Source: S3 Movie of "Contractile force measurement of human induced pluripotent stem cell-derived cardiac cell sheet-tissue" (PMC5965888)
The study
The authors grow purified cardiomyocytes from human iPSCs (line 201B7) as a confluent 12 mm square sheet on a temperature-responsive dish, transfer the sheet without enzymes onto a fibrin gel sheet, and build a load-cell device to measure the force such tissues produce.

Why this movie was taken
It is part of the basic description of the tissue after transfer, here 8 days after it. It is a single-panel macroscopic colour view by digital microscope, with no fluorescent marker; no drug or pacing is mentioned for it. The tissue appears to lie in a dish rather than in the force device. The rectangular pieces at left and right are 3D-printed plastic handles (12 mm × 5 mm, each with a 6 mm × 3 mm hole and a mesh along one side) that hold the fibrin gel; the cell sheet lies on the gel between them. No scale bar or clock is printed; frame interval is not stated.

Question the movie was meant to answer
What, if any, movement does the whole tissue show at this scale, and how is it distributed in space and time?

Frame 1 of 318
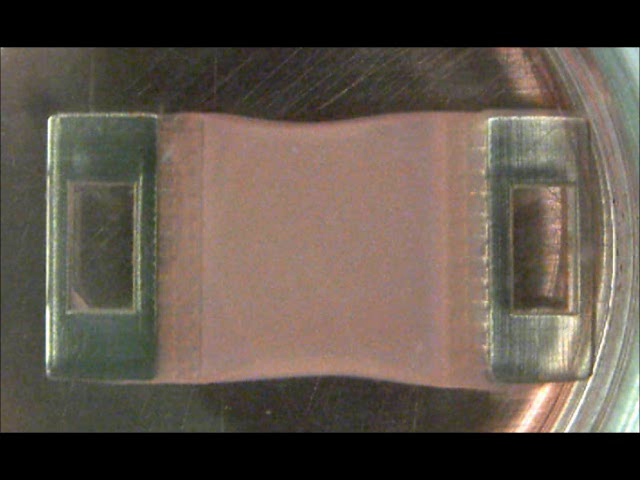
The tissue is a confluent sheet of human iPSC-derived cardiomyocytes resting on fibrin gel, a soft base that lets the cells shorten as rigid culture plastic would not. In cardiomyocytes generally, an action potential opens L-type calcium channels, calcium release from the sarcoplasmic reticulum adds to that entry, and calcium binding to troponin lets myosin pull on actin. Gap junctions carry excitation from cell to cell, while adherens junctions and desmosomes pass on the force. Immature iPSC cardiomyocytes often pace themselves, so a well-coupled sheet could beat without stimulation. Because lifting the sheet without enzymes spares its junctions and matrix, the movie can test whether, eight days after transfer, the cells act as one muscle strong enough to deform the gel and draw the handles together.

Now the tissue spans the handles as a continuous layer without visible tears, still anchored at both meshes. Its two unanchored edges bow inward, narrowest midway between the handles. This waist probably reflects sustained inward tension from the cells, perhaps with gel compaction, though gel shrinkage or stretch alone could also produce it. Individual cells are not resolved, and one frame cannot show whether the sheet is resting or mid-beat; the bowed edges and the handle spacing are the reference for judging any contraction.

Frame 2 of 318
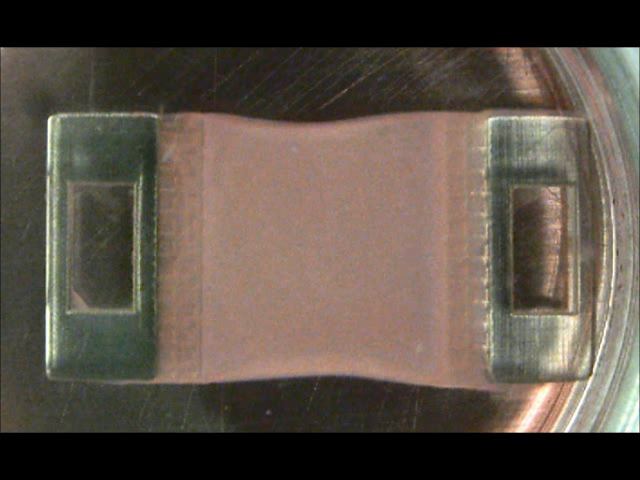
The sheet holds its shape over this single frame step: both free edges keep the same inward bow, the waist is no narrower, and the handles stay the same distance apart. The tissue therefore shows no net shortening here. The cardiomyocytes are probably between beats, in diastole, when calcium has been pumped back into the sarcoplasmic reticulum and few myosin heads are bound to actin. Two matching frames could also fall within a slow part of a beat, or the cells could be producing force too small to deform the gel visibly, so this does not show that the sheet is quiescent.

The waist persists without any visible beat, which fits a standing shape set by steady tension or gel compaction but does not separate the two. The slight change in fine texture across the sheet is video compression, not cell movement.

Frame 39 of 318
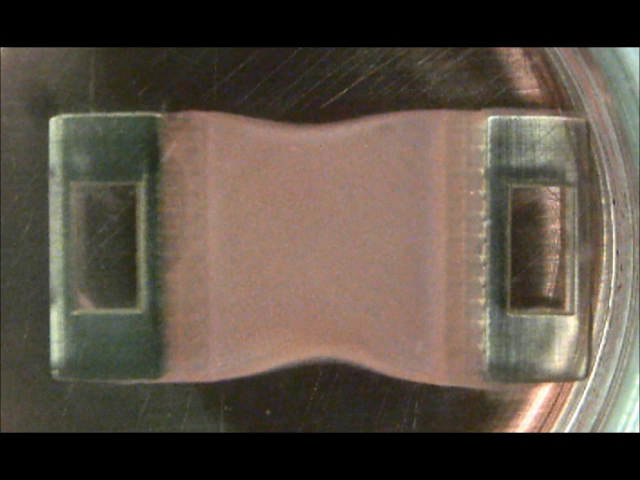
The sheet now contracts as one muscle. It keeps its resting shape through frame 37, then by frame 39 the waist has narrowed by about 7%, while the handles have moved about 2% closer together. Passive stretch would narrow the waist but push the handles apart, so the cells are actively shortening, which supports reading frame 2 as diastole.

The abrupt change across the sheet after a long rest fits an action potential spreading through gap junctions and triggering calcium release almost together, though no conduction wave is resolved. The start is not quite even: the lower free edge supplies about nine-tenths of the narrowing while the upper edge has barely begun, and the lower end of the left handle is drawn in further than its upper end. The lower side may be excited first, or may be softer and freer to move. The tissue narrows most at mid-span, where nothing holds its edges; near the meshes, the handles restrain it. The left handle looks smeared because it is moving fast, so its blur does not by itself show the tissue bending out of plane.

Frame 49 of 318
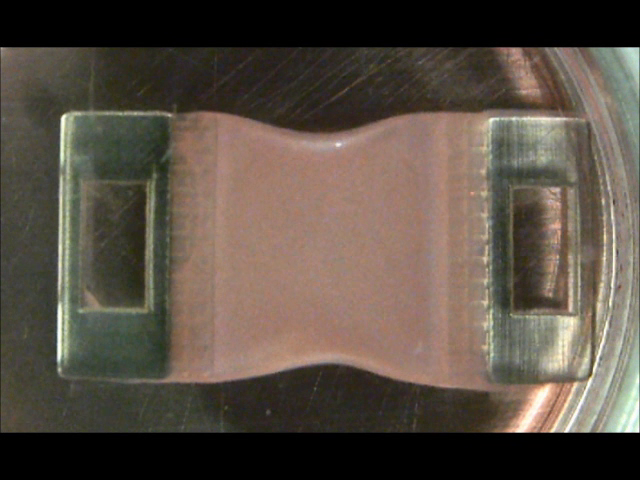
The sheet completes its contraction and begins to relax, so the pull at frame 39 was the rising phase of a beat. The waist narrows by roughly another tenth to its tightest at about frame 42, about a sixth below rest, while the left handle moves in furthest around frames 42–43. The lower edge peaks first, near frame 41, and the upper near frame 43. By frame 49 the waist has regained about half of its narrowing and the left handle slightly less, a small lag that probably reflects fluid drag on the handle.

The cardiomyocytes are probably clearing calcium through SERCA and the sodium–calcium exchanger, letting myosin detach; the compressed gel may help spring the tissue back. The right handle also shifts inward, by roughly a sixth of the left handle's travel, and is already back by frame 48. The tissue therefore loads both ends, but the right probably meets more resistance, perhaps against the curved wall of the dish. A glint along the upper free edge appears near peak and fades as the waist widens, which suggests out-of-plane curling during contraction.

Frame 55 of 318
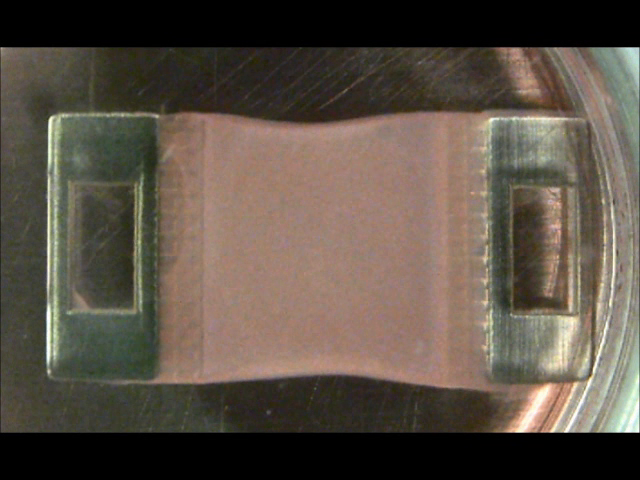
The cardiomyocytes relax across the whole sheet and the tissue re-lengthens, most of it by about frame 53 and slowing to a near-stop by frame 55. The waist widens by roughly a tenth over the interval and the left handle moves outward, while the right stays put. Since contraction took about four or five frames from first movement to tightest waist, relaxation at about thirteen is much the longer phase, as is usual in cardiac muscle. Its tapering probably reflects falling calcium and cross-bridge detachment, combined with viscous drag on the gel and handle.

Myosin can only pull, so once it lets go something else must push the handle out. Elastic recoil of the compressed fibrin gel is the likeliest source, with a possible contribution from titin inside the cells. The edge glint disappears by frame 50, consistent with the tissue uncurling and flattening. The free edges keep a shallow inward bow, so much of the waist came from the beat, while the remainder may be standing tension, gel compaction or incomplete relaxation.

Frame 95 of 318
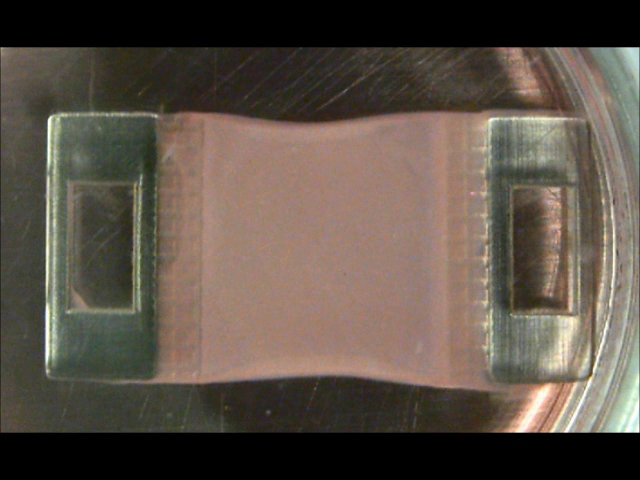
The sheet stays relaxed throughout this interval: its free edges keep the same shallow bow, and no second contraction interrupts the rest. The pause lasts about 40 frames, roughly twice the visible beat, so the tissue spends most of this stretch in diastole. The left handle settles outward only very slightly and its mesh looks a little clearer, probably the last viscoelastic recovery and flattening of the fibrin gel.

Because the waist stops widening, incomplete relaxation, which I left open at frame 55, now looks unlikely to explain its remaining bow; gel compaction or steady cell tension remain possible.

Mechanical quiet does not mean electrical silence. If the beat is spontaneous, some cardiomyocytes are probably depolarizing slowly toward threshold through pacemaker current and calcium cycling, as in other iPSC-derived cardiomyocytes, which this view cannot detect. The absence of local twitching at this scale fits a well-coupled sheet, though weak or small twitches could be missed.

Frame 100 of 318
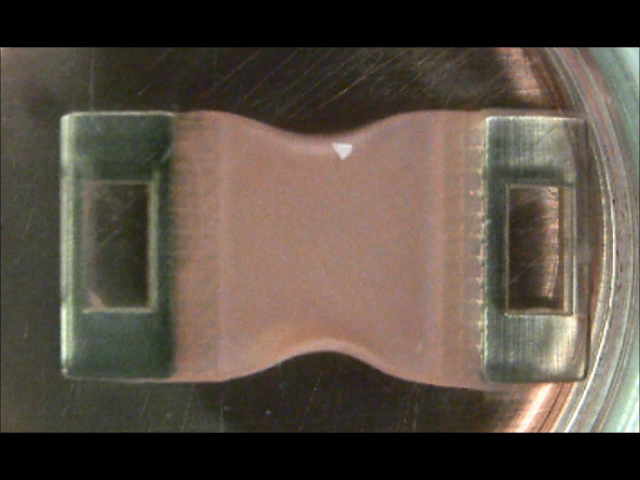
The sheet begins a second beat, so the quiet interval was diastole in a repeating cycle, with this contraction starting about 60 frames after the first. The lower free edge stirs at frame 97 and pulls clearly inward at frame 98, while the upper edge barely shifts. By frame 100 the waist has narrowed by about 15% and the gap between handles by about 6%, mostly through movement of the left handle.

Calcium release is probably recruiting cross-bridges almost together across the sheet. The lower edge led in the first beat too, and again the lower end of the left handle is drawn in before its upper end. Thus the lower side both narrows and pulls lengthwise first, as earlier activation there would produce, although looser gel or uneven friction under the handle remain possible and no pacemaker is located. The handles and waist start within about a frame of each other, so the muscle meets little slack before it moves its load. The returning edge glint repeats the sign of out-of-plane curling. Two beats show recurrence, not yet a regular rhythm.

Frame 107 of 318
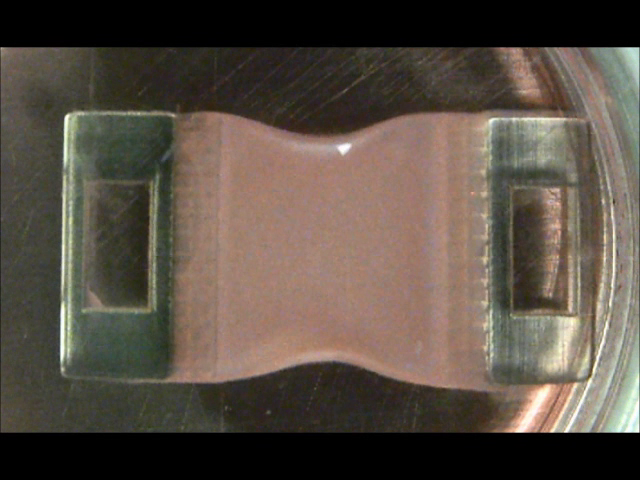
The sheet passes the peak of its second beat and begins relaxing. The waist is tightest around frames 102–103, about 2% narrower than at frame 100, so contraction takes roughly five frames. By frame 107 it is about 5% wider than at frame 100, though still short of its resting width. Falling calcium is probably releasing cross-bridges while the compressed fibrin recoils.

The lower free edge, which led the contraction, also recovers first, from about frame 102, while the upper edge stays drawn in until about frame 104. That matched lead is what earlier activation on the lower side would give, but uneven gel stiffness or sideways tilt could also produce it.

The right handle moves outward and is back at its resting place by frame 107, when the left is still three-quarters of the way in, as in the first beat. Since the gel is still shortened, the right end has probably run back against a stop, perhaps the dish wall, leaving the rest of the recoil to push the left end. The left handle sharpens while the waist is still tight, so its earlier blur was rapid motion.

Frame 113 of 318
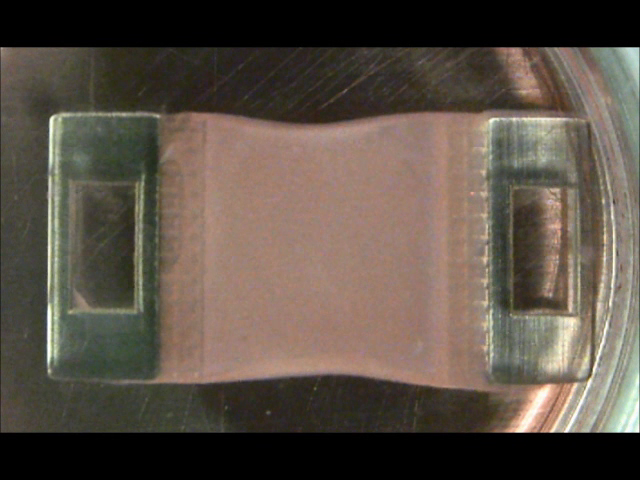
The sheet completes most of its second relaxation. The waist widens by about 11%, fastest around frames 109–112 and then slowing, while the gap between the handles lengthens by just over 4%. Cytosolic calcium is probably falling toward its diastolic level, so myosin heads detach faster than new ones bind and the compressed fibrin can push the tissue back to length. As that stored strain runs out and fluid resists the handle, recovery tapers.

Relaxation has now lasted about ten frames from peak, roughly twice the contraction. The first beat showed the same asymmetry, which suggests a repeatable cycle of fast calcium release and slower removal, though gel and handle mechanics also shape it.

Both free edges now recover nearly together, so the lower edge's lead was mostly confined to the turning points of the beat. The right handle stays still, leaving the left to take up all the lengthening. The upper-edge glint vanishes by frame 109, consistent with uncurling early in this recovery.

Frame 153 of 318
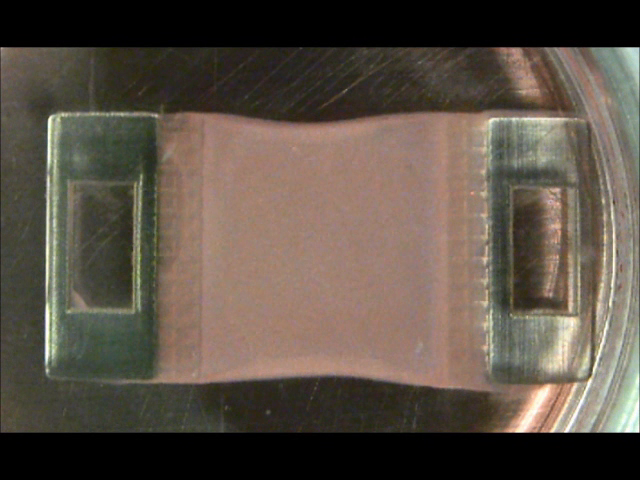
The sheet finishes relaxing and then rests in diastole, with no third beat by frame 153. The waist widens by only another 1%, and the left handle creeps outward by about half a percent of the gap, nearly all of it by frame 118. This short tail probably reflects fibrin's viscoelastic recovery, as its network unbends and draws fluid back in, plus drag on the handle. A small remainder of calcium-activated tension could contribute, but the view cannot separate these.

The tissue settles back into the same shallow bow as after the first beat, to well within 1% of its width and length. Each contraction is therefore recoverable in shape, so the standing waist probably built up over a longer time than single beats. Its place is not quite recovered: the right handle now rests about 0.05 mm toward the lower side of its starting point, having taken one small step in each beat, so the uneven pull probably makes the construct slip slightly on the dish.

This second pause already matches the first at roughly 40 frames, supporting a slow repeating cycle. If the rhythm is regular, the next contraction should begin around frame 158, which will test it.

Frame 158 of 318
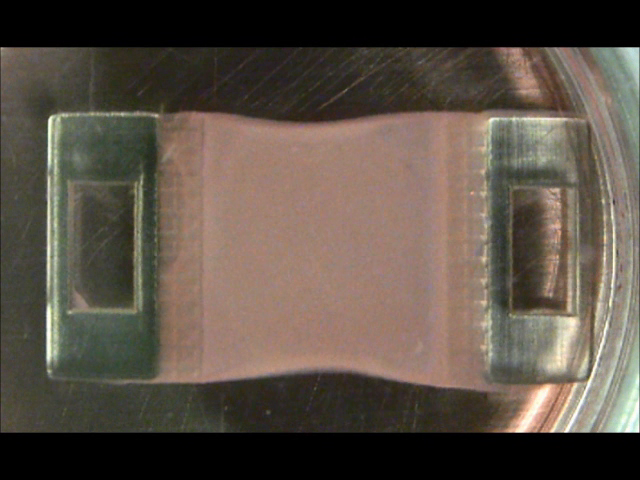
The sheet starts its third beat on schedule. It stays in diastole through frame 156 or 157, and by frame 158 the lower free edge has pulled inward, narrowing the waist by about 2%. The second beat began about 60 frames earlier, close to the gap between the first two, so the cardiomyocytes now appear to keep a regular rhythm. With no pacing mentioned, that probably reflects a stable group of self-depolarizing cells driving the whole sheet through gap junctions; later fibrin-gel tissues made from the same iPSC line do beat spontaneously (PMC12371756). External pacing would nonetheless look the same here.

Calcium is probably just beginning to engage cross-bridges, since the handles have barely shifted inward. The lower edge leads again while the upper edge hardly moves, as in both earlier beats. The repetition argues against chance and points to a fixed feature of the tissue, either a consistent activation site on the lower side or a softer, freer margin there. The motion of this single frame cannot choose between them.

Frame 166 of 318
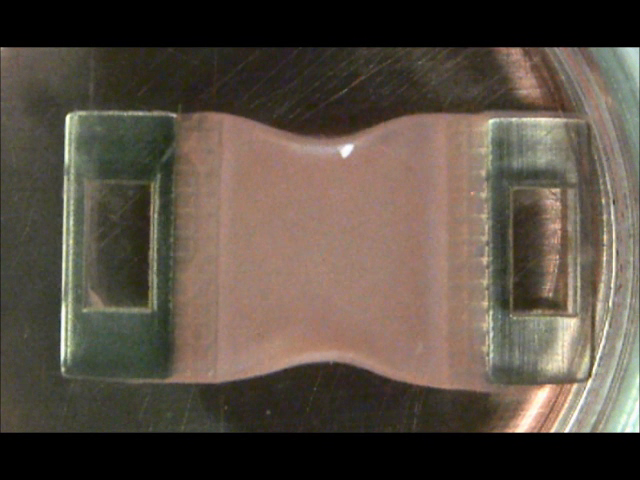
The cardiomyocytes complete the third contraction and turn toward relaxation, repeating the second beat's time course. The waist is about 5% narrower by frame 159 and tightest near frame 162, about 15% below its frame 158 width, before recovering about a third of that by frame 166. Calcium release is probably recruiting cross-bridges within a few frames, then falling as reuptake lets myosin detach.

The left handle moves furthest inward around frames 162–163, so the main pull is again along the tissue as well as across it; the right handle shifts inward only slightly and is back by frame 166. The lower free edge leads, then recovers from about frame 162 while the upper edge stays drawn in until about frame 164, strengthening the case for a fixed asymmetry. The left handle turns with it, its lower end drawn in first and its upper end pulled further in at peak, so the order applies to the lengthwise pull as well. Bright glints at both free edges near the peak suggest both margins curl. The left handle smears during the upstroke but sharpens at peak, so its blur is rapid motion.

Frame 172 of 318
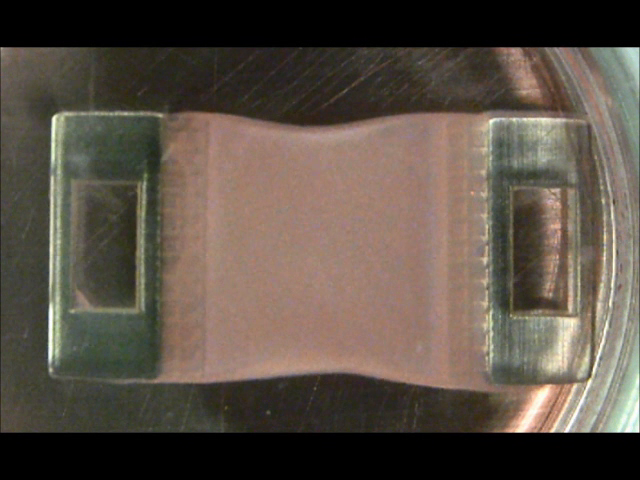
The sheet relaxes from its third beat, with both free edges now moving outward together and the waist widening by nearly 10%. The gap between the handles lengthens by about 4%, all of it through the left handle. As in the second beat, the lower edge's lead is largely confined to the turning point, so the two margins probably differ in when they turn more than in how they relax.

The left handle starts slowly, moves fastest at frames 170–171 and is only beginning to slow at frame 172, so recovery is incomplete. A steady fall in cross-bridge number could produce this: while many myosin heads remain bound they oppose the compressed fibrin, and as calcium reuptake frees them, recoil increasingly wins. Fluid drag on the handle would also delay its start. The upper-edge glint fades by frame 170, consistent with uncurling. Ten frames after peak, this beat follows roughly the second beat's course, so the cycle is repeating with little visible fatigue.

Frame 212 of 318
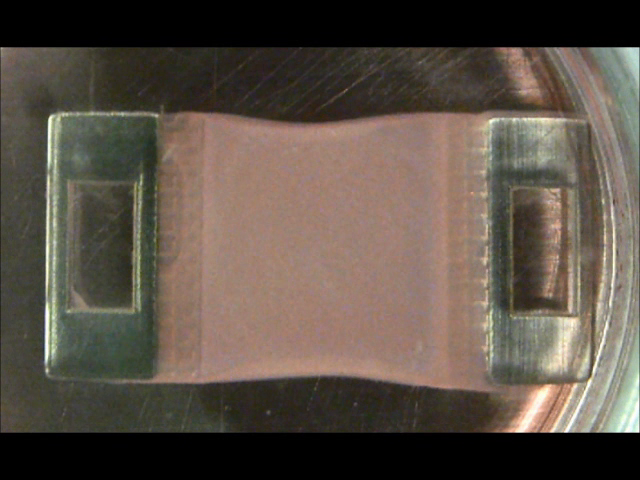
The sheet finishes its third relaxation and returns to diastole. The waist widens by about 3% and the left handle moves outward by about 1% of the gap, mostly by frame 179 with hardly any creep afterward. The slowing that was only beginning at frame 172 therefore completes within the next several frames, as expected when few cross-bridges remain and the fibrin's stored strain runs out.

The tissue again settles into its shallow bow, so three beats leave no lasting shortening. They do leave it slightly displaced: the right handle has stepped another few hundredths of a millimetre toward the lower side, and the left handle rests a fraction of a degree turned. No extra contraction breaks the rest, which argues against competing pacemaker sites or triggered beats strong enough to move the whole sheet, though small local twitches could be missed.

The pause greatly outlasts mechanical recovery, so the rate is probably set by slow depolarization of the pacing cells rather than by how fast the muscle relaxes; slow external pacing would look similar. A fourth beat near frame 217–218 would extend the regular rhythm.

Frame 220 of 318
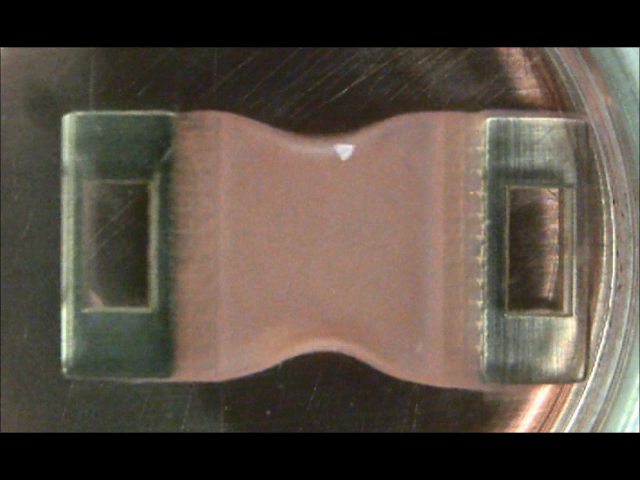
The sheet fires its fourth beat on time. It rests in diastole through frame 216, and by frame 219 the waist is already about 11% narrower, so the onset falls about 60 frames after the third. Three similar intervals point to a steady drive, probably spontaneous pacing, although external pacing would look the same.

Cross-bridges are probably still being recruited at frame 220, when the waist is about 15% narrower than at rest and the gap between handles about 6% shorter. The lower edge leads again, followed by the upper edge, whose margin now flashes as it curls. The left handle does most of the travel, still blurred by its speed, while the right shifts in slightly.

The tissue shrinks both along and across its length, as expected if its cardiomyocytes pull in many directions, though alignment is not resolved. Since cells and wet gel hardly lose volume in one beat, the tissue must thicken or bend out of plane; the curling margin supports bending.

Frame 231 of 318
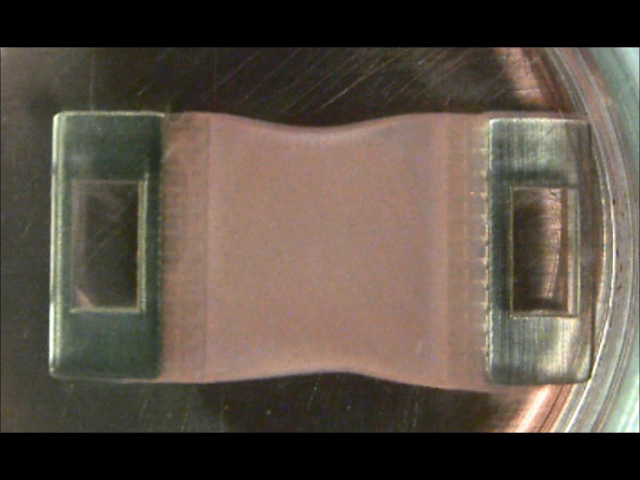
The sheet reaches the peak of its fourth beat and relaxes through most of its stroke. The waist is tightest near frames 221–222, about 2% narrower than at frame 220, and by frame 231 it is about 14% wider than at frame 220. Cross-bridges are probably detaching as calcium is cleared, while the compressed fibrin recoils. The lower edge again starts outward first, with the upper staying drawn in until about frame 224 and its glint gone by frame 229.

The left handle is furthest in near frame 222 and is still travelling outward at frame 231. The right handle also moves out, taking roughly a quarter of the lengthening since frame 220, and is back at rest by frame 227. Since a band under tension pulls on both ends, this unequal travel probably reflects greater friction or resistance at the right, rather than weaker cells there.

All four beats narrow the waist by about a sixth, with no strong–weak alternation, suggesting that calcium stores refill adequately during each long rest.

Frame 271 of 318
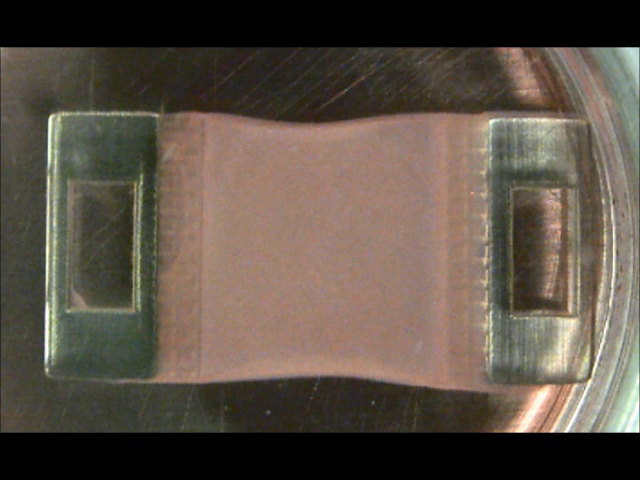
The sheet finishes its fourth relaxation and rests in diastole, with no fifth beat by frame 271. The waist widens by about 3% and the left handle moves outward by about 1.5% of the gap, nearly all by frame 240, while the right handle barely moves. The few remaining cross-bridges are probably detaching early in this interval; the faint creep afterward fits slow fibrin recovery better than continued muscle tension.

The left handle eases into its resting position without overshoot or rebound, so drag and gel viscosity, rather than the handle's inertia, govern the final return.

The sheet returns to its earlier resting width and length, so four beats leave no lasting shortening. No extra beat interrupts the wait, consistent with a single dominant drive, spontaneous or paced. A regular rhythm predicts the next contraction near frame 277–278.

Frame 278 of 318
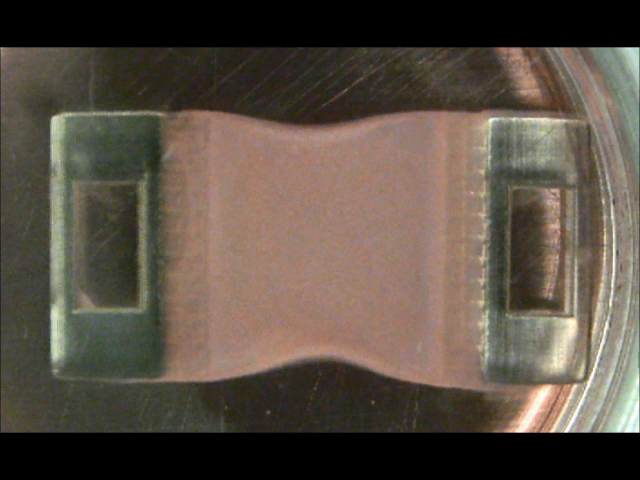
The sheet launches its fifth beat on schedule. It stays in diastole to about frame 276, the lower free edge is clearly lifting at frame 277, and by frame 278 the waist is about 8% narrower. Four intervals of roughly 60 frames now support a steady drive, spontaneous or externally paced.

Calcium release is probably recruiting cross-bridges rapidly, since most of the narrowing appears in a single frame step. The lower edge supplies nearly nine-tenths of it, again ahead of the upper. In other human iPSC-cardiomyocyte sheets, excitation travels at roughly 10 cm/s (PMC7844414), so crossing 12 mm would take about a tenth of a second. At ordinary video rates that could account for a lag of a few frames, but the frame interval is unknown and a softer lower margin remains possible.

The gap between handles is already just over 2% shorter, with the right handle contributing more than a quarter, so both ends clearly bear the load from the start.

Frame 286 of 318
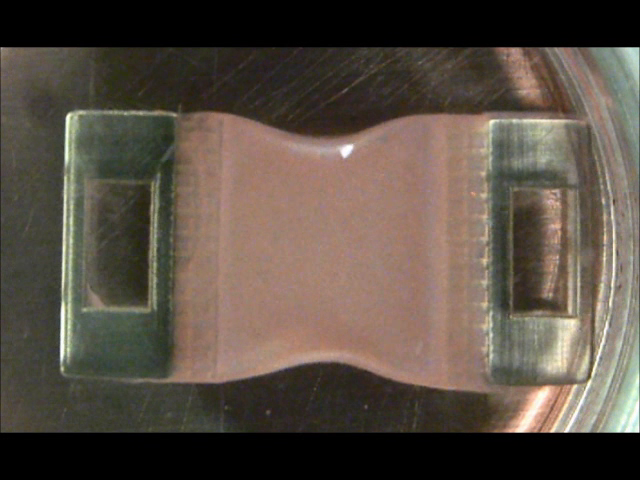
The sheet reaches the peak of its fifth beat and turns into relaxation. The waist is tightest near frames 281–282, roughly 9% narrower than at frame 278, and the left handle is furthest in at about frames 282–283, again just behind the muscle. By frame 286 the waist has regained about a third of its lost width, but with the edges swapped relative to frame 278: the lower margin has moved out while the upper stays drawn in and curled. Calcium is probably falling and cross-bridges detaching, so recoil is gaining.

The left handle also rotates by about half a degree from its resting angle, its upper end now pulled further in than its lower end, whereas at frame 278 the lower end led. This suggests that the upper side pulls lengthwise later and lets go later, which favours a true timing difference over a softer lower margin alone; uneven friction under the handle could also turn it.

Frames 278 and 279 are a repeated frame, as occurs about every fourteen frames, so lags of one or two frames cannot be converted into conduction speed.

